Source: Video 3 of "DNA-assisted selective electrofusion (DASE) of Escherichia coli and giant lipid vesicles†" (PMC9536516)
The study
The authors mix giant spheroplasts, made from Escherichia coli HST08 by removing the outer membrane and cell wall and growing them in penicillin G, with giant DOPC lipid vesicles. They compare ways of bringing the two together before an electric pulse: an AC field, or DNA constructs anchored in the membranes.

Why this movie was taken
It is an example of the standard AC-field protocol, labelled NSE (non-selective electrofusion), without DNA constructs. An AC field (1.9 MHz, 4 V RMS) first gathers the objects; a DC pulse (50 µs, 600 V/mm) is then applied, by the paper's convention at about 0 s. Spinning disk confocal, single panel. Red: FM4-64, spheroplast cytoplasmic membrane. Blue: SYTO41, spheroplast nucleoid (DNA). Green: TopFluor cholesterol, vesicle membrane. The printed clock runs from 0.00 to 6.12 s, 19 frames, about 0.34 s apart. Scale bar 5 µm.

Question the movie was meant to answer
What happens to the membranes and the DNA of neighbouring spheroplasts and vesicles after the pulse, and when?

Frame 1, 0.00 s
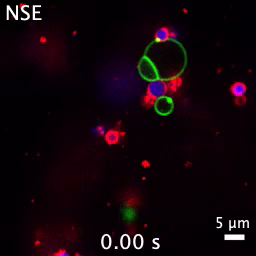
Giant spheroplasts are *E. coli* cells reduced to a cytoplasmic membrane around cytoplasm and DNA. Without a wall they round up, and their bare bilayer can touch, and potentially fuse with, a cell-free DOPC vesicle. The AC field polarises cells and vesicles so that they attract one another into chains. The 50 µs pulse should then charge the membranes, most strongly at the poles facing the electrodes, and open pores; where two porated bilayers touch, they may join, mixing lipids and contents. Larger bodies reach higher voltages, so they are also more likely to rupture.

Here a chain has assembled but its compartments remain distinct: a small spheroplast, a vesicle about 10 µm wide with a smaller one pressed against it, a spheroplast about 4.5 µm wide, and another small vesicle. The wall between the paired vesicles is brighter in TopFluor, as expected for two adhering bilayers. SYTO41 fills much of both spheroplasts and is absent from the vesicle lumens, so no DNA transfer is evident. FM4-64 stays mainly on the spheroplasts and the membrane blebs or debris clustered around them; its overlap with TopFluor at the upper contact could be close apposition or slight lipid exchange. If the pulse has already fired, it has left no clear fusion or lysis yet.

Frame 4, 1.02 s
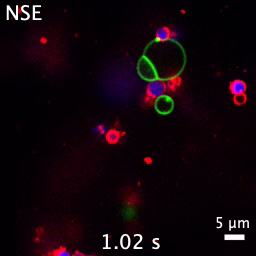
The chain is still held together without any visible merging. The bright wall between the paired vesicles persists, both spheroplasts stay round, and SYTO41 remains inside them, so no fusion pore has visibly widened and neither spheroplast has lysed. In pure lipid vesicles, electropores usually reseal within tens of milliseconds, and fusion necks often widen within a second. The pulse has therefore probably either not fired yet, despite the nominal zero, or not joined these contacts.

FM4-64 and TopFluor still overlap only locally at the upper contact. Lipids in a fluid DOPC bilayer diffuse several micrometres in a second, so a continuous membrane should have let the dyes begin to spread; this favours close apposition over the slight lipid exchange suggested earlier, without excluding it.

Beside the isolated spheroplast, a round FM4-64-bounded compartment without detectable SYTO41 becomes sharp, probably by moving into focus. It looks like a DNA-free bleb or vesicle of cytoplasmic membrane, rather than a new product of the pulse.

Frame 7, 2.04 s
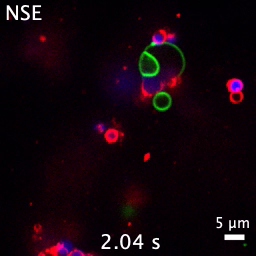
The large spheroplast and the large vesicle have abruptly fused into one compartment. The walls separating them disappeared within a single 0.34 s step, between 1.70 and 2.04 s, leaving TopFluor on the vesicle's outer arc and FM4-64 mainly on the spheroplast side. Porated bilayers probably joined, and tension then widened the neck. The pulse therefore probably fired in this step rather than at the nominal zero. The chain's ends have drawn almost 2 µm closer, as expected if the joined bodies pull toward a compact shape.

SYTO41 now forms a faint haze reaching into the former vesicle lumen, while the spheroplast end still holds most of it. Cytoplasm has probably begun to mix; the haze could be loosened DNA, RNA or free dye. The membrane dyes have not yet visibly mixed around the rim.

Fusion was selective: the adhering small vesicle stays closed and bulges into the shared compartment, while the upper spheroplast and lower vesicle remain separate.

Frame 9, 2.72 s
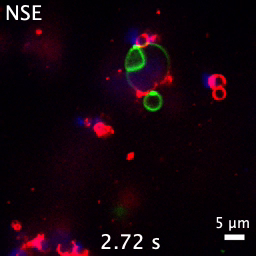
The fused compartment is relaxing into one rounded hybrid as its membrane and contents begin to mix. The step where the spheroplast met the vesicle smooths out mostly by 2.38 s, probably as membrane tension redistributes area. TopFluor now continues faintly down the former spheroplast flank, which is the first clear lipid mixing and suits lateral diffusion through a continuous bilayer. FM4-64 stays in patches on the spheroplast side, probably attached blebs or debris.

SYTO41 spreads through the shared lumen, with a denser lobe advancing past the small vesicle into the former vesicle half. A whole chromosome should diffuse too slowly for this, so flow during merging, or movement of RNA or free dye, probably contributes. The adhering small vesicle still excludes SYTO41, so its membrane remains sealed.

Unfused spheroplasts appear to be losing contents too. The isolated one drops to about half its SYTO41 signal by 2.38 s although its FM4-64 ring stays sharp. The upper one's compact SYTO41 body turns by 2.72 s into a dimmer, diffuse cloud beside its membrane, while its neighbouring bleb keeps a compact spot. Drift between channel captures explains the shared sideways offset, but not this dimming and spreading; leakage or DNA expulsion through pores is likely.

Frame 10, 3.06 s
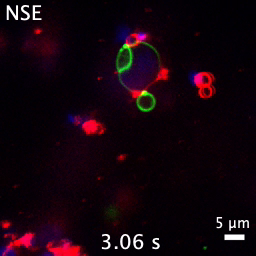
The fused hybrid keeps rounding, and the adhering small vesicle gives way to it, flattening from a bulging wedge into a lens about 4 µm thick, down from about 5 µm, but slightly longer. The hybrid is probably rounding under tension and pressing its contents against a softer neighbour. The vesicle's uneven lower wall suggests slack membrane, so it may also have leaked some volume through pores; a shift in focal plane could explain part of the thinning. The vesicle still excludes SYTO41, so it has not fused.

Within the hybrid, SYTO41 now fills the lumen faintly, but not evenly: a broad lobe, about 1.4 times as bright as the rest, lies in the former vesicle half. It could be loosened DNA carried across as the lumens merged. FM4-64 gathers into two clumps joined by a thin, almost straight wall, so this spheroplast-derived flank has not rounded fully and the rim remains incompletely mixed.

The upper spheroplast's lumen is now nearly free of SYTO41 inside a sharp FM4-64 ring, and a diffuse SYTO41 cloud sits just outside it, so it has probably expelled DNA without fusing or losing its membrane. FM4-64 newly overlaps TopFluor where the lower vesicle touches, but the sample is drifting during capture, so this is weak evidence for lipid exchange; the vesicle remains round and separate.

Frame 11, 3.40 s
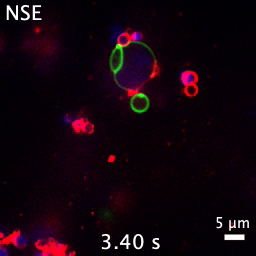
The adhering small vesicle continues to give way to the fused hybrid. It thins from about 4 to 3 µm at nearly the same length, and its bent, uneven wall becomes a smooth, nearly symmetric lens. The hybrid itself barely changes size, so rounding under tension is probably spreading the vesicle along the contact. Continued leakage through pores is also possible, but one focal plane cannot give its volume. It still excludes SYTO41, so its membrane keeps it separate from the hybrid's mixed contents.

On the hybrid's rim, one FM4-64 clump now lies as a longer band along the membrane, perhaps because attached blebs are flattening or spreading, although drift blur could contribute. The wall between the clumps stays nearly straight, so rounding is incomplete.

FM4-64 no longer overlaps TopFluor at the lower vesicle, which remains round. This argues against lasting lipid exchange there. SYTO41 is again mostly inside the isolated spheroplast's outline as drift slows, so its displacement was a capture offset, yet its peak is at most about 60% of the level before fusion; it has probably leaked dye, RNA or DNA and kept the rest. The upper spheroplast's lumen stays dark beside its fading SYTO41 cloud, which supports expulsion.

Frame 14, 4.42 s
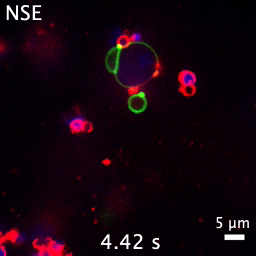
The fused hybrid relaxes further toward a sphere by pushing sideways into the adhering small vesicle. It shortens along the chain by roughly 0.7 µm and widens across it. The wall shared with the small vesicle becomes almost flat while the vesicle's outer wall bulges outward, changing the lens into a D shape. A nearly flat wall suggests that their pressures are now similar. The vesicle's thickness stays near 3 µm, so this looks like displacement rather than continued leakage, and it still excludes SYTO41.

On the hybrid's spheroplast side, the straight wall now bows outward. One FM4-64 clump there also carries TopFluor, consistent with slow lipid mixing. SYTO41 fills the hybrid's lumen, but its denser cloud, about 1.5 times as bright as the rest, holds its place near the former vesicle side instead of dispersing, as loosened DNA might.

The lower vesicle's TopFluor-rich cap gathers by 4.08 s into a round bud, about 1.5 µm wide, on its shoulder. The vesicle carried a similar bright patch before the fusion, so this is probably excess membrane rather than a product of the contact. At the upper contact, FM4-64 overlaps TopFluor again but does not spread, favouring apposition over fusion.

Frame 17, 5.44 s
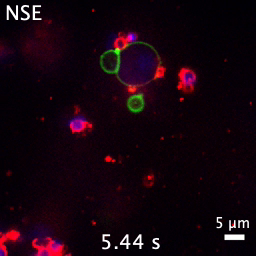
The fused hybrid is now nearly circular, about 10.7–11.4 µm across, and the adhering small vesicle rounds up instead of being squeezed further. The vesicle thickens steadily from about 3.3 to 4.7 µm as its contact shortens by roughly 1 µm, and the shared wall now bows slightly into the hybrid. Its internal pressure has therefore probably overtaken the hybrid's. This recovery suggests that the earlier thinning was mostly reversible deformation rather than leakage, although rotation or a focal shift could contribute. It still excludes SYTO41, so it has not fused.

On the spheroplast-derived flank, the rim is now smoothly curved, and an FM4-64 band gathers into a compact clump outside it, probably an attached bleb. The broad SYTO41 cloud persists within the hybrid, about 1.6 times as bright as the surrounding lumen, perhaps loosened DNA.

The lower vesicle's bud shrinks to a small tip. It may be reabsorbing, but the vesicle's thicker, smaller outline suggests a focal change. A slight gap now separates it from the hybrid, arguing against fusion there.

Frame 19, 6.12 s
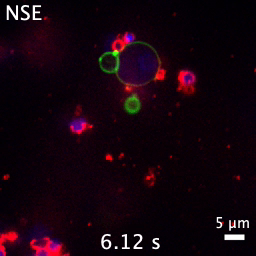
The fused hybrid has almost reached mechanical rest, at the same nearly circular size, while the adhering small vesicle finishes rounding. The vesicle grows only from about 4.7 to 5 µm across the chain and shortens by about 0.5 µm along its contact, so elastic recovery is slowing. Its outer wall gains a TopFluor-rich spot that lasts through both captures, possibly spare membrane gathered as rounding reduces the area needed, or a bud rotating into focus. It still excludes SYTO41.

TopFluor now traces nearly the whole hybrid rim, faintly overlapped by FM4-64 on the spheroplast-derived side. Four seconds is long enough for substantial lipid diffusion around it; the remaining FM4-64 clumps are therefore probably attached blebs. SYTO41's broad cloud keeps its place, which suits a loosened, slowly diffusing chromosome better than free dye.

The lower vesicle looks filled, probably because focus has shifted toward its cap. It and the upper spheroplast remain separate, so only one contact has visibly fused.

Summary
Electrofusion works because a strong pulse opens pores in bare bilayers; where porated membranes touch, they can join, and tension then widens the neck. The AC-field chain held separate compartments until 1.70 s. By 2.04 s the large spheroplast and large vesicle shared one lumen, with SYTO41 beginning to enter the former vesicle. By 2.72 s SYTO41 had spread and TopFluor had reached the former spheroplast flank. By 5.44 s the hybrid was nearly circular, about 11 µm across. TopFluor traced almost its entire rim at 6.12 s, overlapped by weak FM4-64, so the membranes had probably mixed.

The adhering small vesicle deformed under the hybrid until about 3.4–4.4 s, then rounded up unfused. The lower vesicle also stayed separate. Unfused spheroplasts changed too: the isolated one lost about half its SYTO41 signal between 2.04 and 2.38 s, and the upper one's compact SYTO41 body became a diffuse cloud outside its sharp FM4-64 ring between 2.38 and 3.06 s.

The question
The movie answers it partly. After the pulse, one spheroplast–vesicle pair joins and its contents and lipids mix, while neighbouring contacts do not visibly fuse but nearby spheroplasts probably leak or expel DNA. Lumens merge between 1.70 and 2.04 s, SYTO41 spreads by 2.72–3.06 s, and lipid mixing is nearly complete around the rim by 6.12 s; the 0.00, 2.04, 3.06 and 6.12 s frames show this.

The pulse has no visible marker here, but it probably fired between 1.70 and 2.04 s rather than at the nominal zero. In sister recordings on the same clock, fusion in the L-DASE and Z-DASE examples and a nearly threefold jump in YOYO-1 signal also first appear at 2.04 s. Fusion would then follow within one 0.34 s step. SYTO41 spread shows content transfer but cannot prove that an intact chromosome moved. One event cannot establish selectivity or frequency.

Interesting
1. The upper spheroplast probably expelled DNA without fusing. Its lumen falls to about 30% of its earlier SYTO41 signal and stays dark, its FM4-64 ring stays sharp, and the bleb beside it keeps a bright SYTO41 spot, so drift between channels cannot explain the loss. SYTO41 bodies also appear beside spheroplasts after fusion begins in the Z-DASE recording. Confidence is moderate to high for loss of signal and moderate for DNA expulsion. Fast z-stacks, simultaneous channels and a labelled chromosomal locus would test this.

2. A broad SYTO41 cloud persists in the hybrid from about 2.38 s to the end, 1.4–1.7 times as bright as the rest of the lumen from 3.06 s. It may be an expanded nucleoid released from crowding and confinement, rather than dispersed RNA or dye. A similar cloud forms in the Z-DASE hybrid. Confidence is high for a persistent cloud and low to moderate for its identity. Tagged HU protein, RNase controls and longer tracking would help.

3. The small vesicle flattens, then rounds without fusing. Reversible deformation as tension in the hybrid changes is plausible, although leakage, rotation or focus could contribute. Confidence is moderate for the shape change and low for the cause. Volumetric imaging, a tension-sensitive dye and an encapsulated marker would separate these.

